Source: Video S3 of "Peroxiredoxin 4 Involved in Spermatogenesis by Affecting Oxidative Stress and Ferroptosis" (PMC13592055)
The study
The authors delete Prdx4, an X-linked gene for an antioxidant enzyme of the endoplasmic reticulum, in C57BL/6 mice by CRISPR/Cas9 and examine testes, sperm and fertility at several ages and after testicular heating (43 °C water-bath, 15 min daily for 3 days; controls 25 °C).

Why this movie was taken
It is one of four recordings for computer-assisted sperm analysis (CASA): wild-type control, wild-type heated, Prdx4 knockout control and Prdx4 knockout heated. By file order this should be the knockout control (adult, about 9 weeks, not heat-stressed), but the file itself carries no label, so the group is not certain. The cauda epididymis was minced in HTF medium at 37 °C for 5 min to release the sperm. Single greyscale view, no fluorescent marker described; the small red marks are not explained in the paper. 90 frames; frame interval and scale are not given.

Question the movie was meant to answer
How many sperm are there in this group, what fraction move, and how do they move, for comparison with the other three groups?

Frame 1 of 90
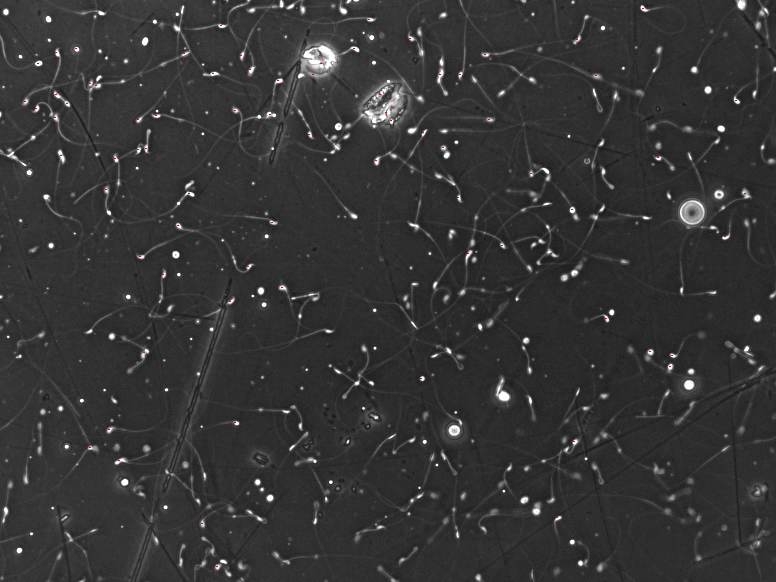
Mature mouse sperm, freed from the cauda epididymis into HTF, lie crowded and crossing one another, many showing a bright head, a thicker midpiece and a long, faint flagellum. In a working sperm, dynein motors slide the axoneme's microtubules to bend the tail, using ATP from midpiece mitochondria and from glycolysis along the principal piece. Leaving the epididymis for bicarbonate- and calcium-containing medium normally raises cAMP and speeds the beat.

PRDX4 removes peroxide in the endoplasmic reticulum and helps form disulfide bonds in new proteins. In other mice the same gene also makes a testis-specific form that lacks the entry signal for this organelle, sits in the cytosol of spermatids and is still present in spermatozoa [PMC7577974]. If this deletion removes both forms, it could act while germ cells are being built or in the sperm themselves. If this is the unheated knockout, the recording tests whether the mice can still yield abundant, motile sperm without added heat stress.

Sperm are plentiful here, so production and storage have not failed outright. Some tails curve smoothly; others bend sharply near the midpiece, and a few cells meet in star-like clusters, which could be sticking or simple overlap. Bright swellings along some tails may be retained cytoplasmic droplets. Round bodies could be shed droplets, lipid or other cells; the small marks, probably software detections, also fall on some of these and miss many sperm. One frame cannot show which cells are beating.

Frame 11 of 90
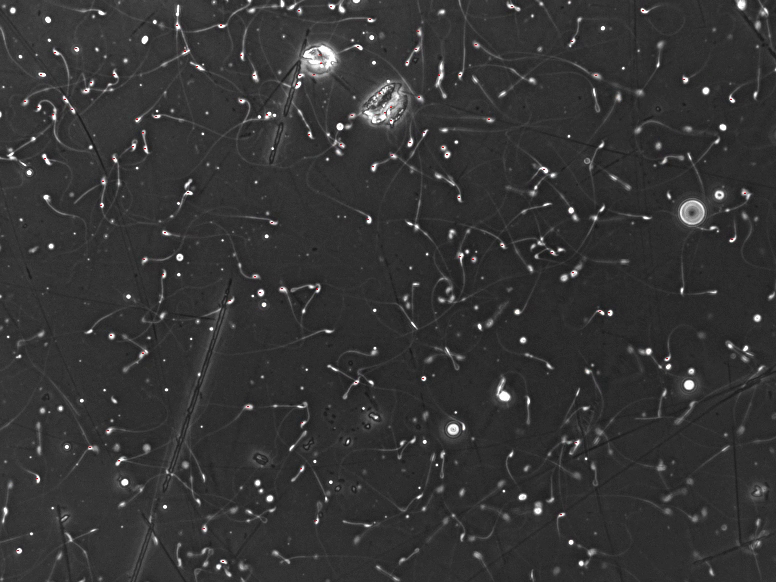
The sperm population is mixed: some cells are actively swimming, while many others stay in place. One sperm flips its flagellum from a bend on one side, through nearly straight, to the opposite bend and back, which fits dynein pulling alternately on opposite sides of the axoneme. Its head rocks but gains little ground. Nearby, other sperm swing their heads from side to side and also creep forward, turning the beat into thrust. A hairpin-bent cell flexes into a V, so a sharply bent tail need not be a dead one.

Many heads hold position with little tail change. These cells may be immotile, short of ATP, or stuck to the glass. Most round bodies barely move, so bulk flow does not explain the swimmers' varied directions; one body's small drift could be stirring by nearby tails.

If this is the unheated knockout, losing PRDX4 has not abolished axonemal function, but speed and motile fraction cannot be judged from so short an interval without a time scale.

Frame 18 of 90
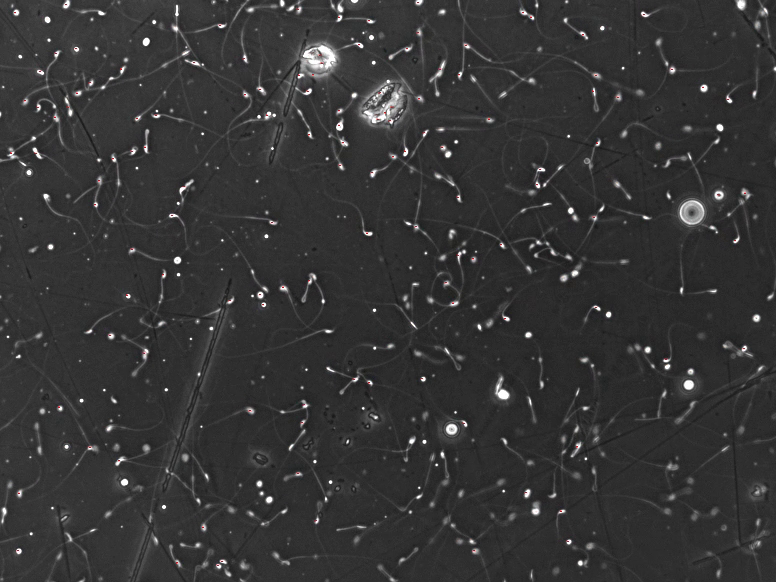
The motile sperm now separate into cells that convert bending into travel and cells that mostly do not. One progressive sperm near the centre swings its head to one side and back while a bend runs down its tail, and the head moves steadily forward by a small fraction of the tail's length. Two others also gain ground in different directions, so dynein activity is coordinated along their axonemes.

The hairpin sperm works differently: its arms first open to about a right angle, then close quickly into a narrow V. The cell still advances, fold first, by about half the length of the arm between head and fold, which is roughly what the central swimmer gains. Its motor is working, and the long tail beyond the fold probably pushes the bent part ahead of it. In other mice, flagella fold like this when sperm swell because volume control fails [PMC6066314]; nothing here shows whether these cells are swollen. A detection mark sits on this bend, so software could log the fold as a head.

Many neighbours still hold position and shape. Small round bodies drift slightly in different directions, which fits local stirring, not bulk flow.

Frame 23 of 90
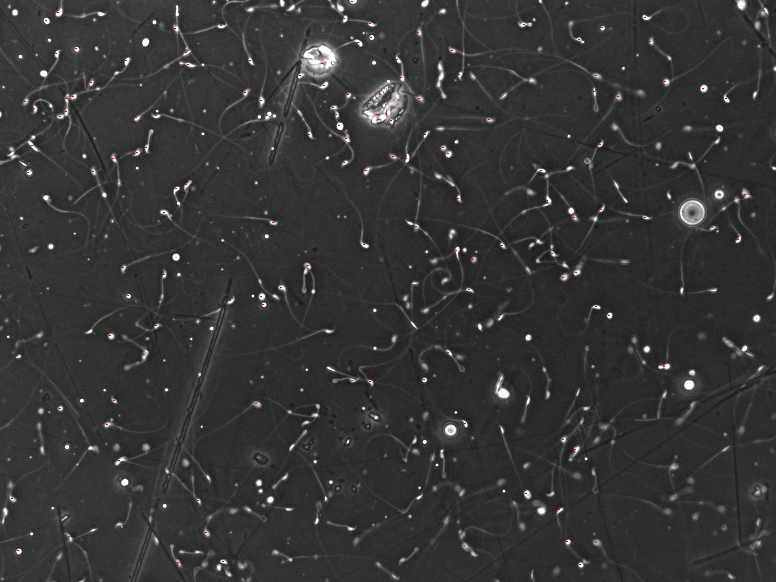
The motile sperm keep a repeating flagellar beat, and the progressive ones turn it into travel. The central swimmer's head swings to one side, then back, over about five frames while its body moves steadily forward and its tail curve changes shape. A second cell to its right advances by a similar distance in another direction, which argues against drift. This fits dynein activity switching between opposite sides of the axoneme, with ATP still reaching the tail.

Beating does not guarantee progress. Below the two large debris bodies, another sperm swings its head well out and most of the way back as its midpiece curves strongly, yet gains almost no net ground. Its head or tail may be held by the glass or a neighbour, or this may be one phase of its beat. The hairpin cell, in contrast, closes until its arms are nearly parallel and travels: its fold moves on by about half the head arm's length, as far as the central swimmer goes, with its tail trailing behind. A sharp fold therefore does not stop propulsion.

Several straight-tailed sperm still show no visible beat, so the mixed population persists. Without the frame rate, the swing cannot be converted to a beat frequency.

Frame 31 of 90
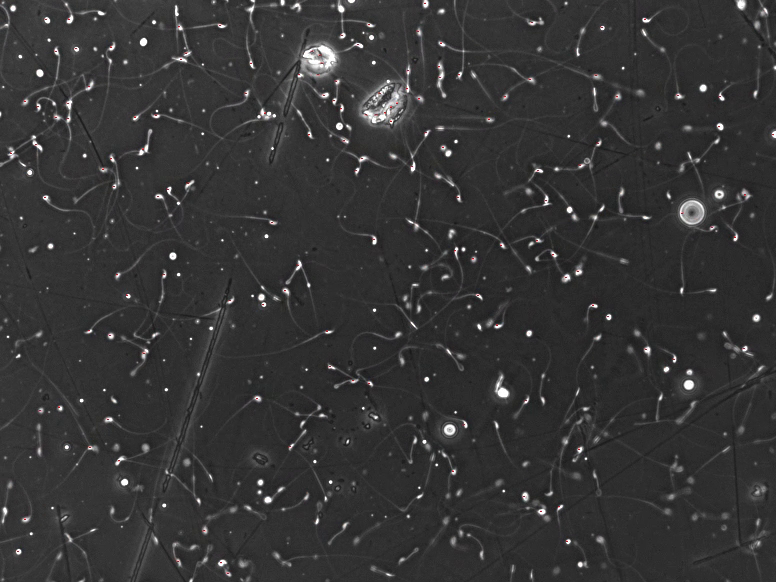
The motile sperm keep beating without obvious fatigue, and one axoneme shows about a whole beat. In the sperm below the large debris bodies, the hooked tail passes through nearly straight, bows the opposite way, then hooks again toward the first side, all in about eight frames, as the head swings across and past its starting point. This fits activity shifting between dyneins on opposite sides of the axoneme. The cell also gains ground, slightly more than the central swimmer does in the same frames, so its earlier swing without progress was probably only one phase of its beat.

The hairpin sperm repeats its cycle: nearly parallel arms open to about a right angle, then fold back to a narrow V, while the fold moves on by about a third of the head arm. Such repetition supports active bending, not passive unfolding.

Farther left, another sperm swings its head out and back while moving forward, so propulsion is not confined to the central swimmer. Several straight-tailed neighbours still hold their shape and position; whether they are dead, energy-depleted or stuck remains unresolved.

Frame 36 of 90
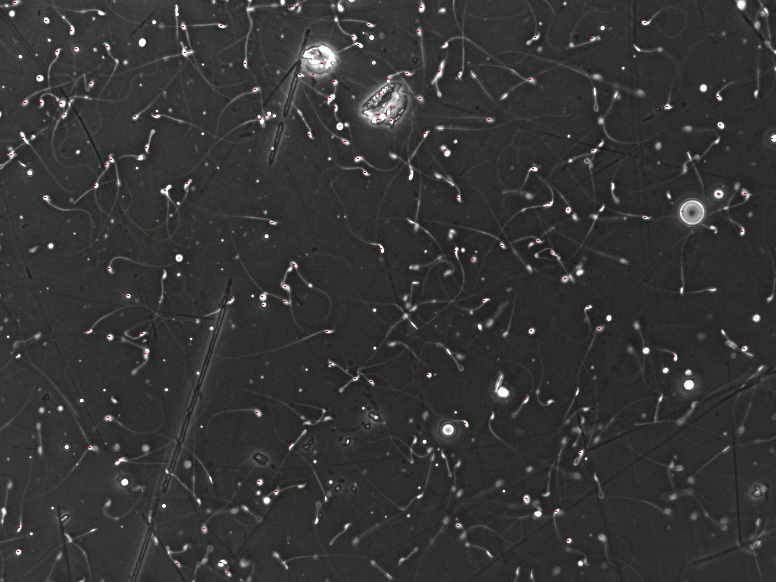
Progressive sperm continue to reverse their bends, and the clearest case now is an isolated cell between the long scratch and the left-hand crowd. Its head swings forward and to one side over about three frames, then swings back, while the front of its tail passes through nearly straight and bows the opposite way. The head ends slightly ahead of where it began. This is a reversal, but not necessarily a full beat cycle, and it fits dynein activity switching sides as bends pass along the axoneme.

A round body beside this tail slides steadily the other way, while nearby bodies barely move. Fluid pushed by the tail could explain this, although a free body drifting above glass-bound ones remains possible.

Just left of the upper debris, another sperm's hooked front tail unfolds into a smooth arc and its head advances slightly. Straight-tailed neighbours remain still, so the difference between cells persists without a sign of general slowing.

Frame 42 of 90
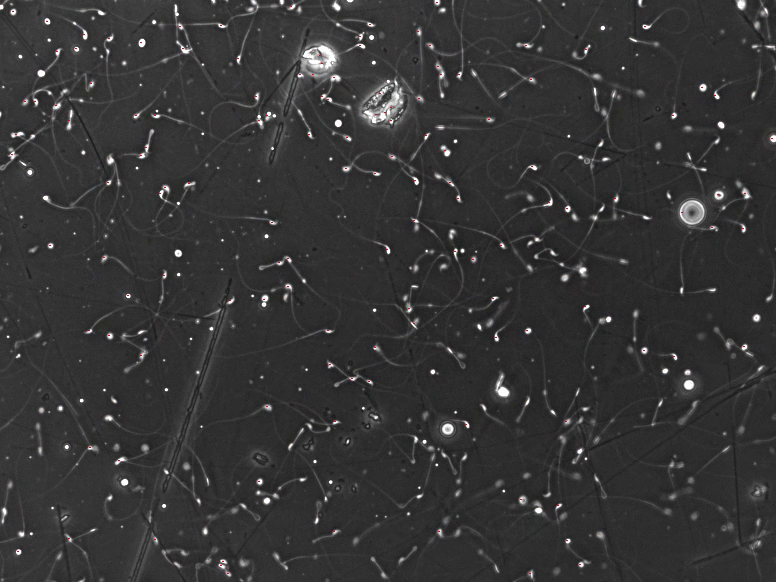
Bend formation and bend travel can now be followed in two sperm that cross below the large debris bodies. One curls the front of its tail into a tight hook, holds it for about three frames, then within a single frame straightens and bends the other way, throwing its head forward and to the side. The other carries a bend that slides away from its head along the tail over the first two frames while a new, opposite bend forms just behind the head. Its tail then flattens, becomes nearly straight, and rises into a broad arch as the head moves down and away. This fits dynein-driven sliding that starts near the base and passes along the axoneme, with each side of the axoneme taking its turn.

Both cells gain ground in different directions, which bulk flow would not explain. The central swimmer and the isolated cell by the scratch also advance modestly, while the hairpin sperm reopens past a right angle with limited travel.

Straight-tailed sperm beside the debris remain still. Active and inactive cells thus share the same medium, pointing to differences in cell condition or attachment, though not to their cause.

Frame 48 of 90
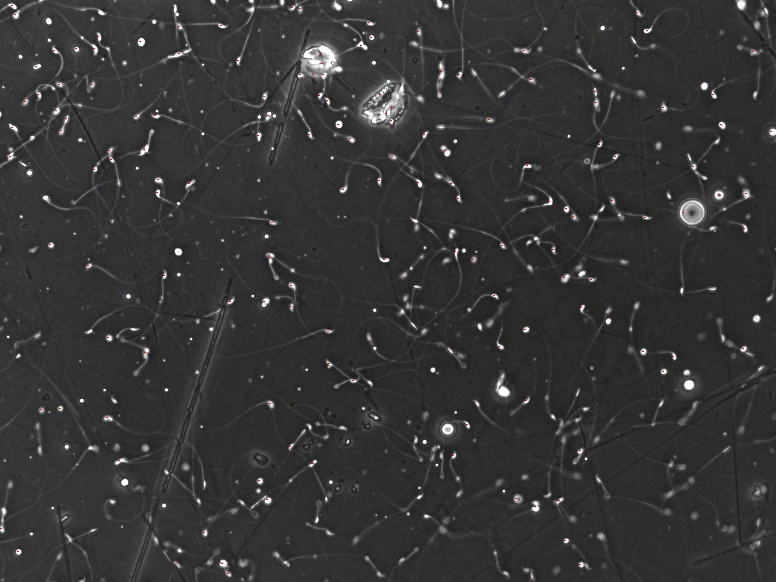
The hairpin sperm shows that a sharply bent cell can still travel. It closes from past a right angle to a narrow V as its shorter arm swings down, while its fold and the midpiece beyond it both move the same way by well over half that arm's length, farther than the central swimmer goes in the same frames. At this scale water's viscosity dominates, so a single hinge that opened and closed along the same path would gain almost nothing. The thrust therefore probably comes from the long tail beyond the fold, whose curve keeps changing, with the folded part pushed ahead of it.

The sperm right of the hairpin first nearly straightens the front of its tail, then turns it downward into an S-shape, and its head edges forward. Below the debris, the cell seen advancing earlier gains more ground as its head swings to one side, back past its start, and partly out again. The isolated cell by the scratch also advances.

Large round bodies and several straight-tailed sperm stay put, so flow explains little of this. Motility remains mixed, without obvious fatigue.

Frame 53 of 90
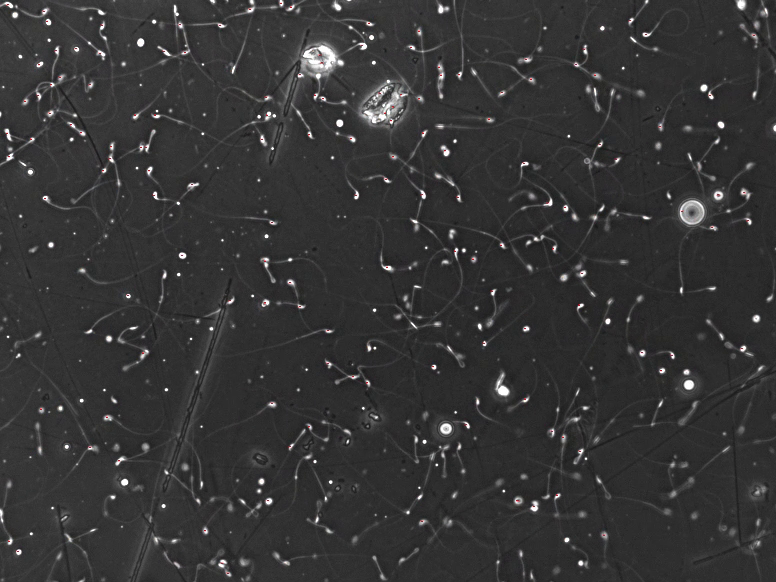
The sperm show how a beating tail makes the head follow a longer path than the cell's net progress. The central swimmer's head swings aside over about two frames, then returns almost to its original line, ending slightly ahead with a sharper hook behind it. With no solid anchor, a bending tail pushes the head sideways as well as forward. CASA separates these components as curvilinear velocity, straight-line velocity and lateral head displacement.

Below the debris, the right-hand sperm of the close pair straightens its arched front tail, then bows it the other way. Its head jumps ahead early and hardly gains afterwards. Deep bends alone do not establish hyperactivation, which in mouse sperm usually develops during capacitation.

The hairpin sperm reopens from a narrow V but stays short of a right angle, with little shift at its fold. Straight-tailed cells, including the parallel pair right of the debris, remain still, so the immotile fraction persists beside active cells.

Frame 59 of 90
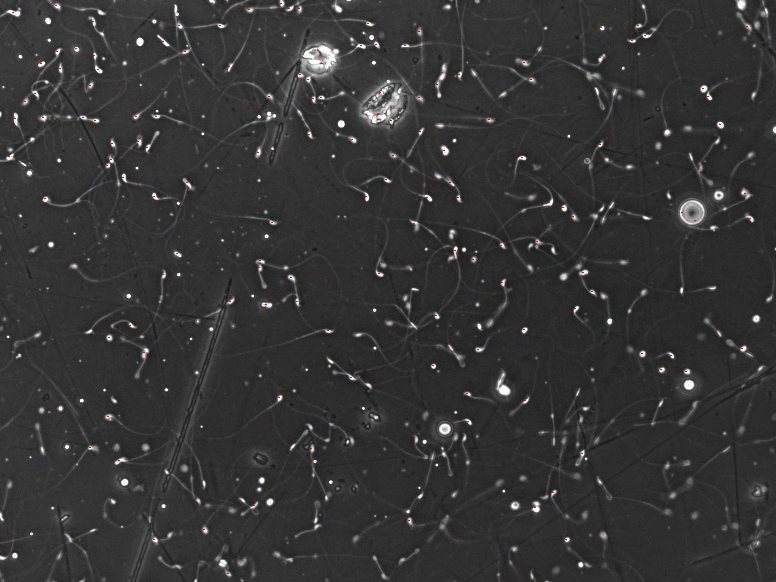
The sperm by the scratch now completes roughly one whole beat, where earlier only a reversal could be claimed. Its tail bows one way, straightens, arches the other way and returns near its starting shape in about six frames. Its head rises and falls as the cell gains only a small fraction of its length. This fits a full round of dynein activity alternating between the axoneme's two sides. If the camera ran at 60 frames per second, as many CASA systems do, that would be roughly 10 beats per second; the true rate is unknown.

In the left-hand crowd, another sperm swings its head sideways over two frames, then travels forward more steadily. A neighbour sweeps its head far to the side, then slows, so a large early displacement is not sustained speed.

The isolated swimmer's detection mark comes and goes, which could bias its count or track. The straight-tailed pair beside the debris stays still.

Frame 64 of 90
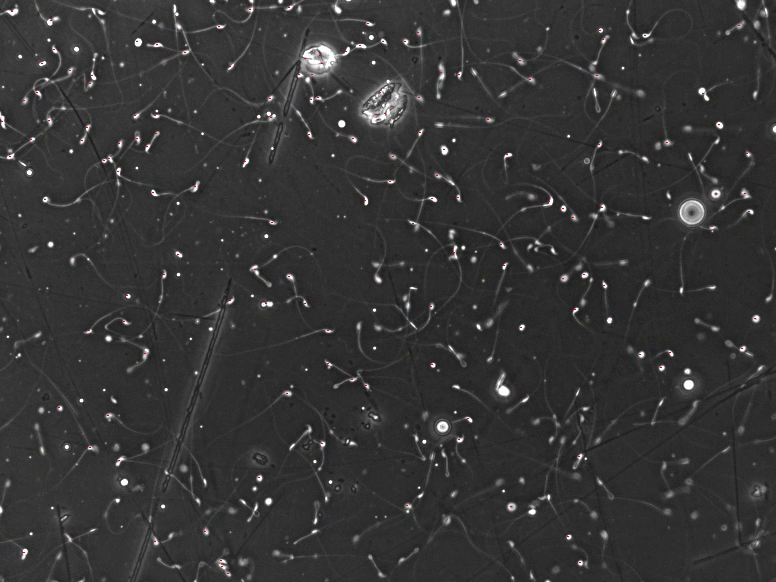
The sperm in the left-hand crowd shows how far a one-sided bend can redirect a cell. Its front end swings through roughly a right angle, quickly for two frames and then more slowly, while the tail behind arches deeply. Unbalanced dynein activity could drive this. In other mouse sperm, calcium entry favours such asymmetric bending, but this may be just half of a large beat, or a cell pivoting where its tail is held.

The hairpin sperm moves in a new way. Its arms stay near a right angle while both rotate the same way by about half a right angle, and the fold keeps moving on, at least as far as the central swimmer does. Its beat thus turns the cell as well as carrying it along.

The isolated swimmer lifts its head, then curls its front tail into a hook with little travel, as a new bend forms near the base. Another sperm just right of the scratch does move forward, while the straight-tailed pair beside the debris stays still.

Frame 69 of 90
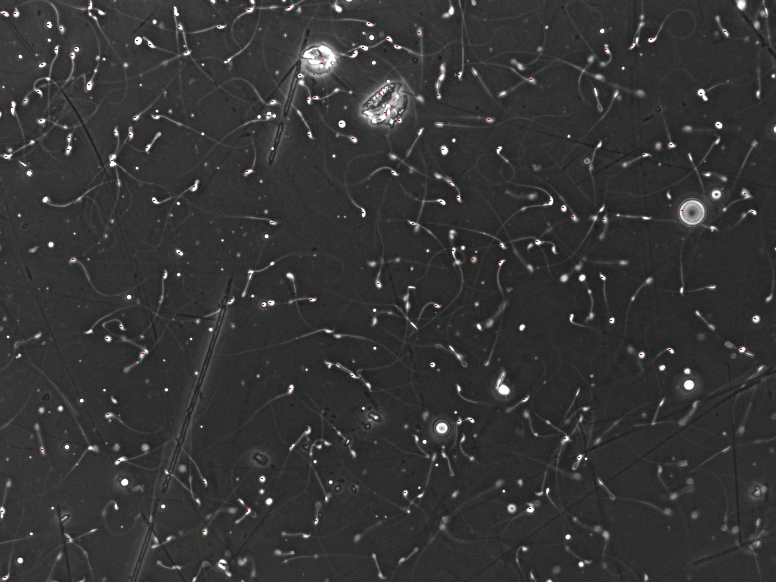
The sperm keep beating, and two cells show how far bending and travel can come apart. The isolated swimmer loses its hook within one frame, its tail almost straight, then bows more gradually the other way and ends in a shallow S-shape as the bend spreads. Its head stays nearly in place, so this reversal yields almost no travel. By contrast, a sperm beside the upper scratch moves its head steadily forward while it swings to one side, across and partly back, which fits well-timed bends travelling along the axoneme.

In the star-like cluster, one head swings up to two others, quickly at first and then more slowly. This sperm has swung to and fro about the same point since the first frame, roughly once every nine frames, so the slowing is probably the turning point of its stroke and not new sticking. It behaves like a cell tethered near the head or neck, whose motor works but cannot carry it away. In other mouse sperm, such attachments are common and can release [PMC4354980].

The hairpin sperm opens from just under a right angle to well past one, mainly through its shorter arm. The straight-tailed pair beside the debris remains still.

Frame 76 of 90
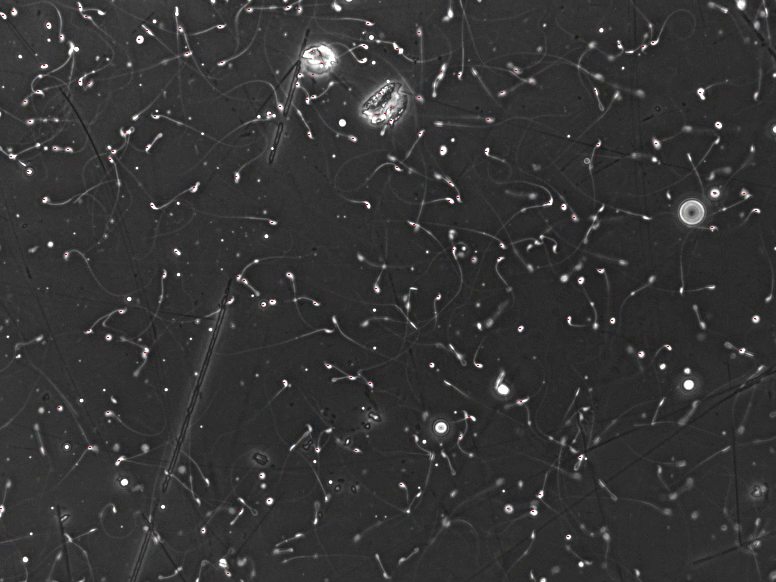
The hairpin sperm can undo its fold and make it again. In two frames it opens from well past a right angle to nearly straight. It then closes over the next five to just under a right angle as its shorter arm swings round, so the cell bends at a preferred site that still flexes. A flexible weak point or strong active bending there could explain this; the clearest droplet-like swelling lies farther along the tail, so it need not be the hinge. The cell meanwhile keeps travelling, its fold moving on farther than the central swimmer's head does in these frames.

In the left-hand crowd, another sperm's front end turns from nearly upright to horizontal while staying close to where it began, again more rotation than travel. The cell beside the upper scratch swings its head to one side and partly back while moving forward, and the isolated swimmer, nearly stalled before, regains a slight advance as its front tail arches. Its stall was thus probably a phase of the beat, not failing energy supply. The straight-tailed pair beside the debris still does not move.

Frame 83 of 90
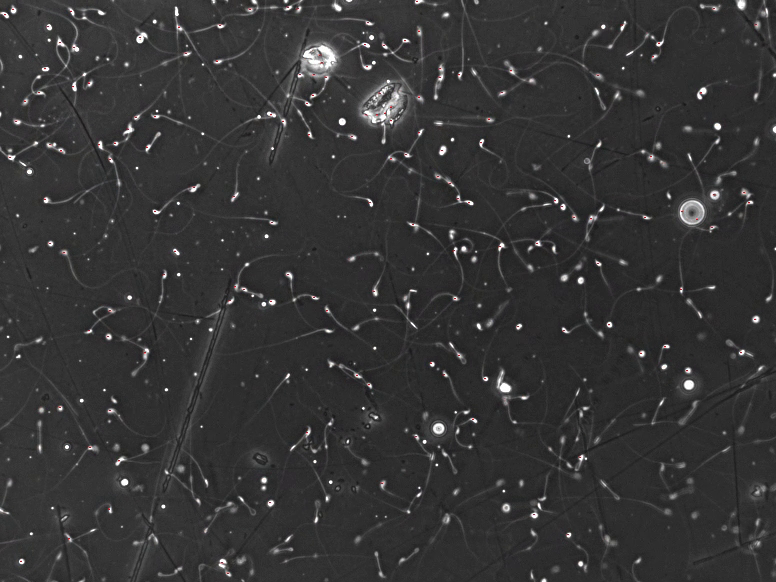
The motile sperm still form and release bends, and most of the travel comes from bends that run along the tail. In the centre, one sperm's nearly straight front tail bows deeply over two frames, then flattens into a shallow wave as its head moves steadily up and away. This fits dynein-driven bending passing back along the axoneme. To its right, another sperm arches from nearly upright into a broad hook and carries its head sideways, more quickly late in the interval. That may be mostly reorientation rather than sustained progress.

A sperm farther down advances at first, then slows as its head nears a bright round body. Contact is possible, but the phase of its beat could also explain it.

To the right of these, one sperm slides down past the bent front of a neighbour while its own midpiece swings from side to side, so the angle between the two crossing cells closes and opens and can pass for a single flexing hairpin. Overlap of this kind is common in so crowded a field and would make a count of bent sperm unreliable. The sperm beside the upper scratch keeps advancing, while the straight-tailed pair beside the debris remains still. Motility is still mixed, with no visible general decline.

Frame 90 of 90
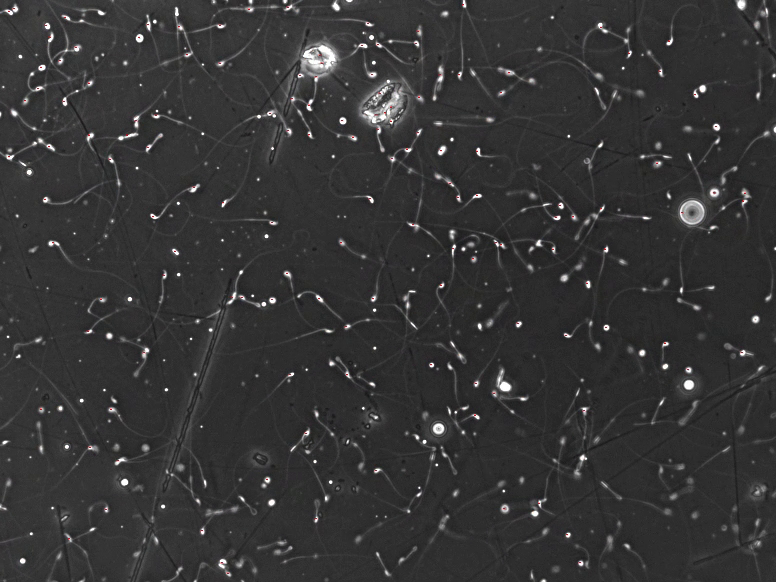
The motile sperm are still beating as the recording ends, and one cell settles an earlier doubt. The central sperm that had hooked broadly and carried its head sideways rises for about two frames, then swings back quickly as its one-sided arch becomes an S-shape, and hardly moves afterwards. Its sideways excursion was therefore mostly one half of a beat, with dynein activity probably switching sides, plus a small net gain.

To its left, another sperm keeps advancing while its front tail swings alternately, and the isolated swimmer also gains ground as its tail arches more deeply. One cell lower down holds its head still, then creeps sideways. The straight-tailed pair beside the debris never beats; one of the two has slid slowly sideways by less than a head's length since the start, which looks passive.

If these are unheated knockout sperm, abundant production and working axonemes persist without PRDX4. Whether their number, motile fraction or speed is normal needs the wild-type recording, and the immobile cells cannot be blamed on the deletion from this movie alone.

